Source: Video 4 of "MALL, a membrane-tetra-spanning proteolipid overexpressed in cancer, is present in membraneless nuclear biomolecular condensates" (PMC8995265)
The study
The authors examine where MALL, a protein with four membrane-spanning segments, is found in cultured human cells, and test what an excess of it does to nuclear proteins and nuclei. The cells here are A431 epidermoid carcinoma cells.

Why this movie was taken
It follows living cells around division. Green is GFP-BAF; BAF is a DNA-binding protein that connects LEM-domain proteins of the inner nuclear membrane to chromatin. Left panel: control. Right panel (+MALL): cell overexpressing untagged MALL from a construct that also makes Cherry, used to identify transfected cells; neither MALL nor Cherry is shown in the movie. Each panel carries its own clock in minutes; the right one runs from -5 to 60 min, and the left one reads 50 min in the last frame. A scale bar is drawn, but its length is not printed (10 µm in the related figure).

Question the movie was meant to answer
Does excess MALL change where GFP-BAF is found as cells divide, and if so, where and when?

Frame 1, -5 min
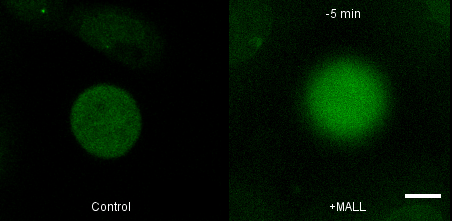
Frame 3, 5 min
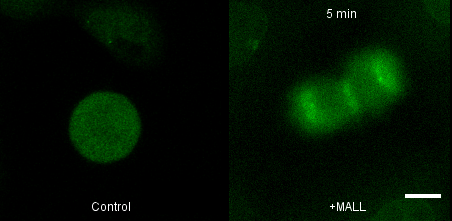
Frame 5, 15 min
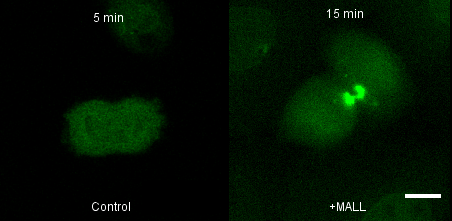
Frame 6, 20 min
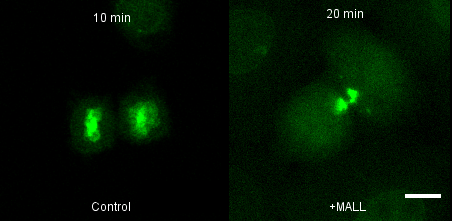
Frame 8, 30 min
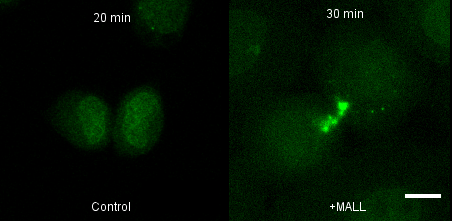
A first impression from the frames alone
Chromatin-associated BAF fades as division-site BAF appears, suggesting competition for one pool. Frames: broad BAF plates are clear at 5 min, weaker at 10 min when the bodies appear, and close to haze by 15 min. Control plates instead become dense and then outline nuclei. Known: BAF coating helps bind chromosomes into one nucleus and recruits LEM proteins. Inference: excess MALL could create a competing BAF sink during the short window of envelope assembly. Focus is a serious alternative, and the clipped bodies prevent a signal budget.

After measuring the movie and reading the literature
Chromosome BAF fades while division-bridge BAF brightens
In the one filmed cell with excess MALL, the DNA-binding protein BAF fades from both sets of separated chromosomes within about ten minutes while bright BAF clumps form at the division site, but BAF also fades quickly from control chromosomes, and nothing measured shows that the clumps took it.

What is untested comes first: no measurement here follows BAF from chromosomes to bodies. That needs photoconversion, unclipped z-stacks and more cells, and the file holds 1 MALL and 1 control division.

As a cell leaves mitosis, BAF coats the separated chromosomes and helps assemble LEM proteins there (established). The first reader saw this coat fade in a MALL-overexpressing cell as BAF bodies appeared at the division site, and proposed competition.

The fade is real in 2 of 2 daughters of that cell. Plate signal above cytosol drops from 57.6k at 5 min to 14.3k at 10 min, with no plate detected at 15 min, while division-site signal rises from 9.3k to at least 55.9k. A neighbouring nucleus stays constant, so bleaching and gain changes are excluded.

The contrast with control was overstated. A BAF band already crosses the division plane at 5 min, while the plates are bright. Both control daughters also fade, from 157k to 94k, 71k and 45k over 15 min, and so does the control in Fig. 7E. The MALL fade is larger by summed excess (-75% against -40%) but not by peak above cytosol (about -57% and -69% against -65%). Whole-cell signal halves in both.

Some differences may remain. MALL plates do not reach control contrast even when the control is blurred, and blurred control nuclei remain as humps where MALL daughters are nearly flat at 15 min. Fig. 7E shows compact DNA nuclei with little nuclear-shaped BAF, and Fig. 7D plots lower nuclear BAF. Against a shortfall, the MALL peak-to-median ratio recovers to 1.77-1.93 in frames 7-8, and Fig. 7F shows nuclear BAF retained beside a BAF-rich bridge.

Plates lose 43k as bodies gain at least 47k, which resembles transfer, but bodies are clipped, the cell is defocused (edge about 16 px against 3-4 px) and one plane is seen. Cytosolic BAF stays near 80 between 5 and 10 min, so the general pool is not visibly exhausted; later it falls without visible body growth. In Video 3 non-body emerin falls from 42 to 20, which could suit a sink, yet nuclear rims still form.

The paper pictures this division and reports bridge BAF and slightly lower nuclear BAF; it does not time the fade or test competition. I judge the events overlapping, not demonstrably linked; a true sink that ends the coat early stays at about 0.15.

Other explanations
1. Competition or sequestration by the bodies (about 25%). For: from 5 to 10 min plates lose 43.3k, bodies gain at least 46.6k; total nearly unchanged, 579k to 573k, while signal outside the body mask falls 579k to 473k (partly because the mask also removes cytosol); nuclear BAF lower in fixed MALL cells (Fig. 7D); in Video 3 the non-body emerin median falls from 42 to 20 while control stays at 31-36, which would fit depletion of emerin, or focus loss or bleaching. Against: clipped, single-plane, defocused, 1 cell; free cytosolic BAF remains plentiful; body excess is about 10% of cell signal (lower bound). Only competition for a small activated fraction would fit, and no BAF state was measured.
2. Mainly focus or cell flattening (about 10%). For: 16 px edges, daughters enlarge; the MALL peak-to-median ratio climbs back to 1.77 and 1.93 in frames 7-8, equal to or above blurred control at 1.6-1.7, which speaks against a nuclear shortfall, though rising background inflates it. Against: steady neighbour; plates resolvable at 5 min in the same blurred cell; blurred control nuclei stay visible.
3. Impaired BAF loading on chromatin upstream of the bodies (about 5%). For: plates never reach control contrast, even a blurred control. Against: the peak may have been missed between frames; BAF state unmeasured.
4. Bodies are trapped chromatin or transfected DNA coated by BAF (a rival for the bodies only). They look green without obvious siR-DNA in Fig. 7E, but a small blue spot lies beside them; small plasmid clusters are not excluded.

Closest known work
Nearest: PMC8995265 (source, opened): bridge BAF and lower nuclear BAF after excess MALL. Left as new: only the minute-scale order (band present with the plates, then plate fade) in 1 cell, already visible in Fig. 7E. 
PMC8776997 (opened): LEM proteins assemble on the telophase core in a BAF-dependent way, and cytosolic transfected DNA binds BAF and gains NE-like membrane with emerin; same idea of off-chromosome BAF sites, no MALL, no depletion of chromosomal BAF in the passages read. 
PMC11835388 (opened): Ankle2/PP2A promotes BAF recruitment to chromosomes after anaphase, with Ankle2/Vap33 also at the midbody; a dephosphorylation defect in Drosophila, not a sink. 
PMC6468536 (opened): emerin with BAF and membranes at the spindle; no competing bodies in the passages read. 
PMC10559310 (abstract only): cytoplasmic DNA compartment with Lap2beta and emerin. 
Searches for BAF titration or BAF at the bridge gave no direct match; these cover titles and abstracts of open papers only.

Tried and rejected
Bleaching or gain change as cause (neighbour steady). Pure defocus as the whole cause (blurred control keeps a nuclear hump; but the ratio in a check points the other way in frames 7-8). 'MALL plates fade faster' (holds for summed excess, not for peak above cytosol). The 43k loss and at least 47k gain as a conserved transfer (clipped, single plane, hand-set cytosol level). GFP inside siR-DNA outlines (figure files not in the sandbox). Emerin as a test of BAF competition (different protein, clipped, Video 3 clock labels repeat).

